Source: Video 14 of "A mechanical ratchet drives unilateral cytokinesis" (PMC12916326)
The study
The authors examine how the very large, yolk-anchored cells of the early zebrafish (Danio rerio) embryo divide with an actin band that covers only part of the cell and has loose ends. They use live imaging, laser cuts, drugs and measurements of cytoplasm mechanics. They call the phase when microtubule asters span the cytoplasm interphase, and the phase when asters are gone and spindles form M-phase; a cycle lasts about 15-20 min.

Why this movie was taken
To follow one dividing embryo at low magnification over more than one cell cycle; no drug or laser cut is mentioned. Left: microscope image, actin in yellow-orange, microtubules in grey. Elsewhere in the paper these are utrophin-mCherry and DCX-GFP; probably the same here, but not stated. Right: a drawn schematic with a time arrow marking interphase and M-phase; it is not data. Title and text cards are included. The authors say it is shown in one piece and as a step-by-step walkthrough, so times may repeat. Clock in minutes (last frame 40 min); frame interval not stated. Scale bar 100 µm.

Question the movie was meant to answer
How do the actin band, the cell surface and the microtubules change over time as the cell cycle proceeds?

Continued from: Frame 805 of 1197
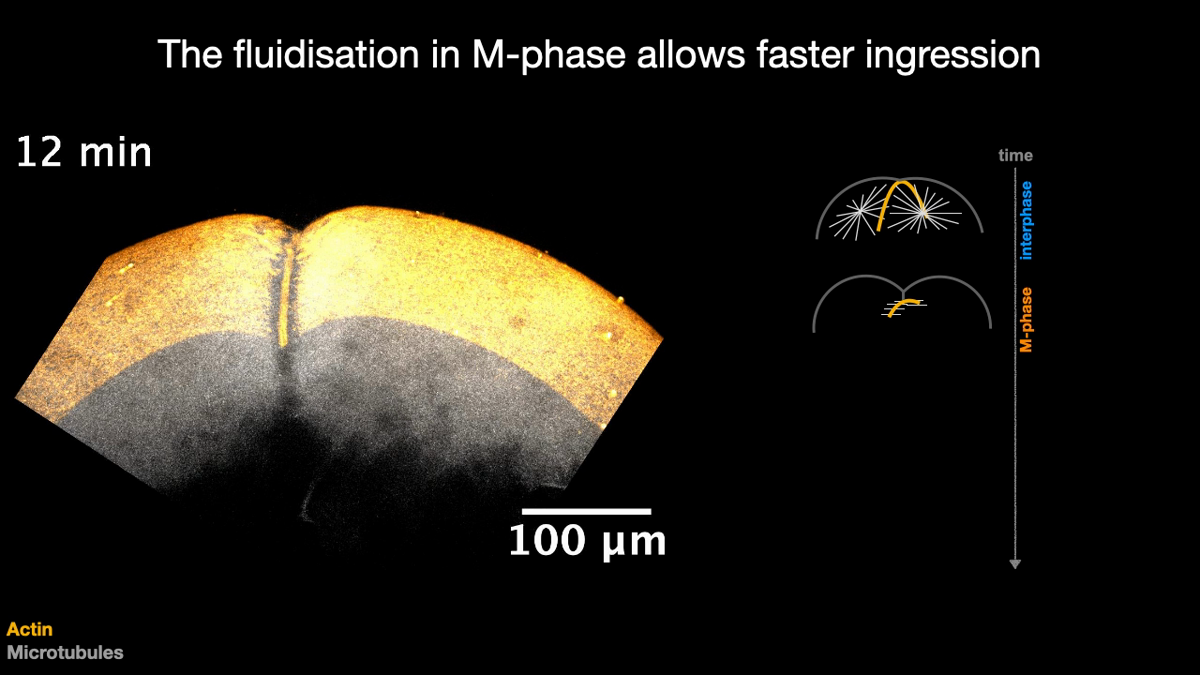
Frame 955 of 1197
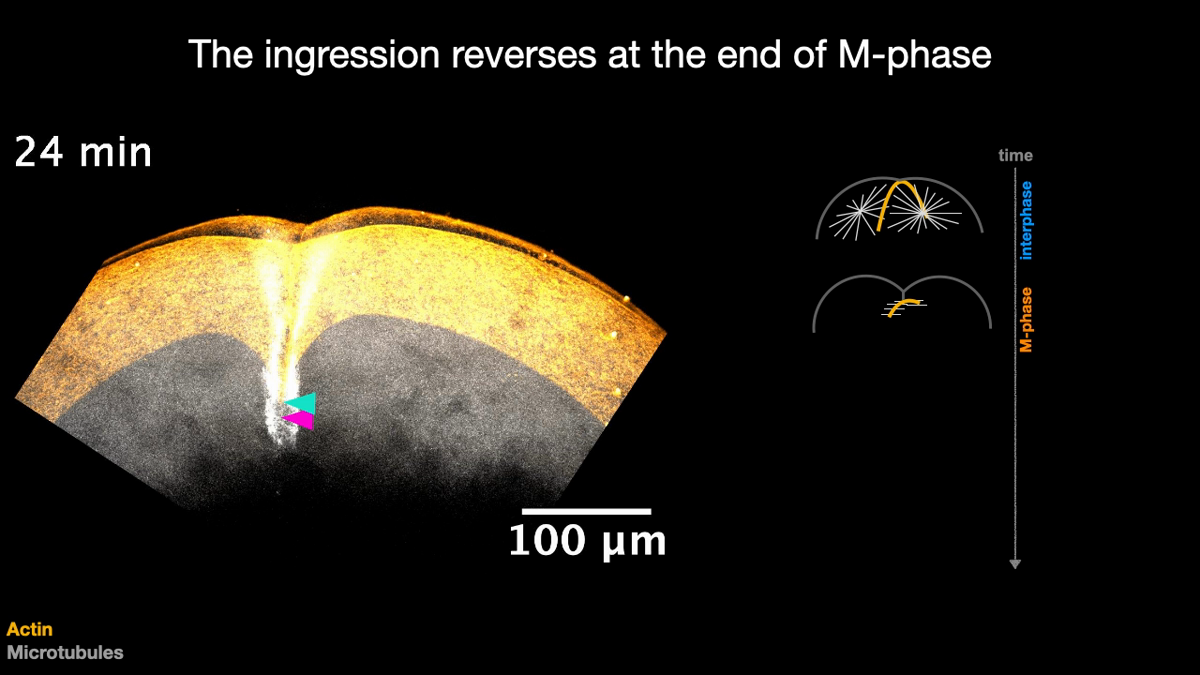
The furrow makes its main advance during M-phase, then slips back as the next interphase begins. The band's tip moves in by roughly 55 µm from 12 to 22 min, fastest between 14 and 17 min, when spindles are present. It slows as they fade at 19 min and disappear by 21 min. Cortical actin is low through most of the advance, and small actin clumps fill the cytoplasm from 14 to 20 min. They vanish as cortical actin recovers.

Between 22 and 24 min the tip retreats by about 10 µm, as the authors' arrowheads mark. The reversal is real: the dense furrow microtubules ahead of the tip also shift outward, so loss of actin signal at the tip alone cannot explain it. The surface notch begins to shallow at about 20–21 min, slightly before the tip turns back, so relaxation may start at the surface.

Recoil coincides with recovering cortical actin and the actin-poor strip of the probable second furrow. Regrowing asters may push back elastically, the band may lose tension, or the new furrow may pull on the cortex. The ratchet therefore leaks slightly, keeping most of the gain.

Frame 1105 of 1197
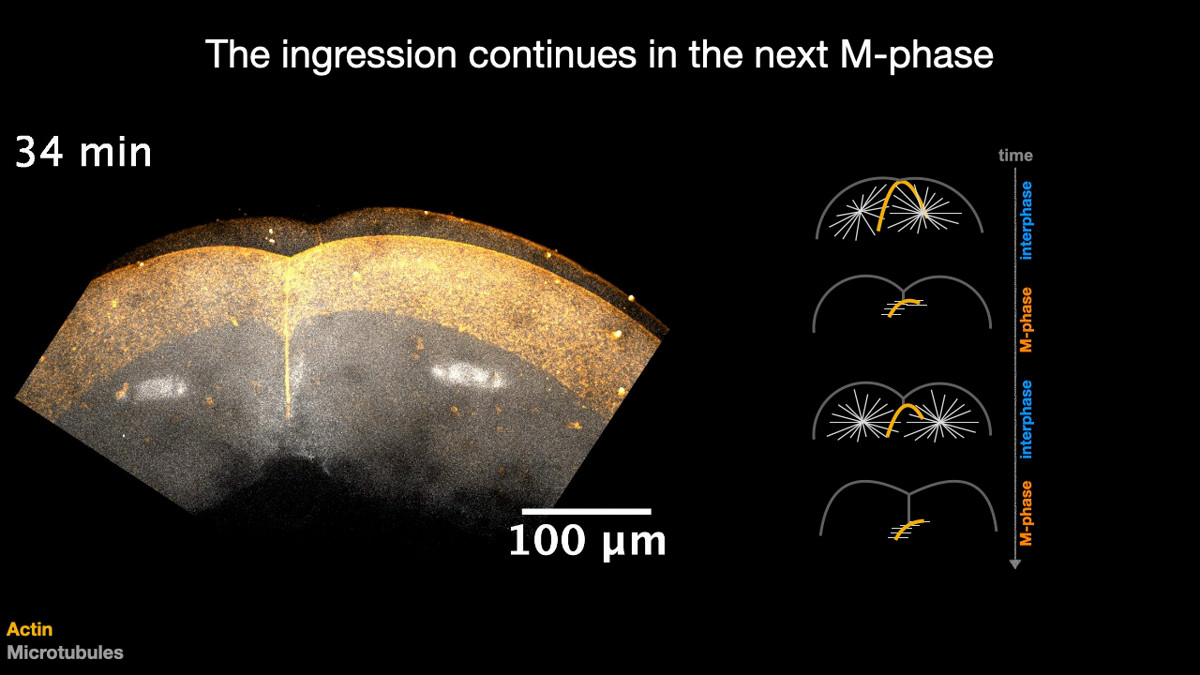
The recoil stops and the furrow is held through interphase, then advances again as the cells enter M-phase. From 24 to 31 min the band's tip stays within a few micrometres of where it recoiled to, while diffuse microtubules fill the cytoplasm on both sides. The dense walls of furrow microtubules break up by 27–28 min and the tip does not slip, so the walls themselves are probably not what holds it. Broader clouds of microtubules remain enriched beside the furrow and could still contribute. The timing supports the authors' view that the asters restabilise the ingression. It also weakens my suggestion that regrowing asters push the band back, since the retreat ends as they fill the cell.

Spindle microtubules are first visible at 31–32 min, as small paired spots that are probably spindle poles, and spindles are clear in both cells by 34 min. Cortical actin falls sharply over the same minutes, and the tip moves in by about 10–15 µm. The V-shaped cleft narrows to a single line, probably as the daughters press together. Small actin clumps return to the cytoplasm from 32 min, as in the first M-phase, so they recur with the cell cycle. Some lie near spindle poles; their role is unknown.

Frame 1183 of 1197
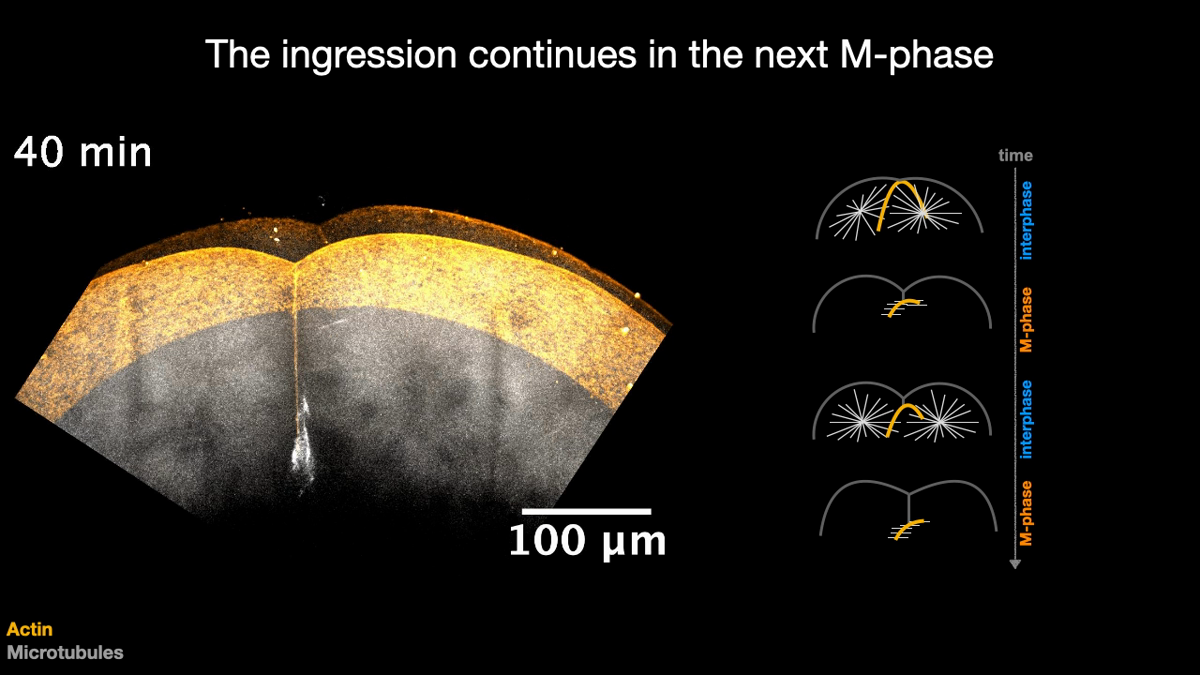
The furrow finishes its second M-phase advance as the cells pass from spindle to new asters. From 34 to 40 min the dim actin tip moves in by roughly 25 µm, and the furrow microtubules travel with it. The advance continues while the spindle poles move apart and the spindle's middle splits into two separating halves, probably anaphase. About 9 µm of it falls between 39 and 40 min, when diffuse microtubules are already refilling the cells. The furrow stands still only in the last half minute, so inward movement outlasts the compact spindle.

The furrow microtubules, loose beside the band at 34 min, condense by 38 min into a dense spearhead around the tip. A similar array formed late in the first advance, so it is probably rebuilt each cycle, perhaps for membrane delivery.

The cytoplasmic actin clumps are nearly gone by 38 min as cortical actin recovers, for the second time, perhaps because both draw on one actin pool. The surface notch, shallow at 36–37 min, sharpens again, which fits rising cortical tension. The band actin, dim at 36 min, partly returns. No recoil appears, but the recording ends too early to exclude it.

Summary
The embryo cleaves by pulling an open-ended actin band inward in steps timed by the cell cycle. It starts as a smooth dome with speckled cortical actin and diffuse microtubules. By 2–3 min of interphase, a faint actin line lies over a microtubule-poor boundary, probably where two asters meet. The band is distinct by 7 min and folds the surface into a notch by 11 min, but its tip barely advances.

Cortical actin thins from 12 min and spindles are visible by 14 min. The tip moves in by roughly 55 µm from 12 to 22 min, fastest at 14–17 min, then recoils by about 10 µm by 24 min. It holds through interphase until about 31 min while microtubules fill the cytoplasm.

Spindles return at 32–34 min and the furrow advances again. It keeps moving as the spindles pull apart, probably in anaphase, and as asters return, standing still only at the last time point. By 40 min, microtubule-poor lines between the separated spindle halves probably mark the next cleavage planes. The authors propose that asters stiffen the cytoplasm and hold the furrow, while fluid M-phase cytoplasm lets it ingress.

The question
The movie answers the descriptive question clearly for one embryo. The band assembles in interphase as the surface begins to notch (frame 190). It moves in faster after M-phase begins (frames 805–955), recoils slightly, holds while microtubules refill the cytoplasm, and advances again with the next spindles (frames 955–1183). The surface follows only partly: its notch deepens around M-phase entry, becomes shallower from about 20 min, and later narrows to a line between the daughters.

It answers the mechanism only partly. Timing fits a ratchet, but stiffness and tension are not visible, individual asters are not resolved in the first cycle, and nothing is perturbed; the authors address that elsewhere, reporting faster ingression after microtubule depolymerisation (Supplementary Video 13). The final hold is too brief to test.

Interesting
1. Actin alternates between two places. Cortical actin thins in both M-phases, and cytoplasmic actin clumps appear in both, at 14–20 and 32–38 min, vanishing as the cortex recovers. Cell-cycle kinases may shift actin from cortex to cytoplasm. I am confident of the alternation, but not of a shared pool. Test: quantify both pools with a second actin probe while arresting or advancing mitosis.

2. The dense furrow microtubules form late in the first advance, break up by 27–28 min and gather again around the tip by 38 min. They are probably rebuilt each cycle; zebrafish furrow microtubules have been suggested to mediate local exocytosis (PMC2686166). The dense walls seem unnecessary for the interphase hold, though broader microtubule clouds stay beside the furrow. I am moderately confident, from two cycles. Test: locally depolymerise them with a photoswitchable drug while tracking vesicles and tip position.

3. The recoil at 22–24 min coincides with the probable second furrow and recovering cortical actin, and the surface notch starts to shallow a minute or two earlier. The new furrow may pull on the old one, or band tension may drop. The recoil is clear, its cause uncertain. Test: ablate the new furrow, or measure band tension by laser cutting, at that moment.

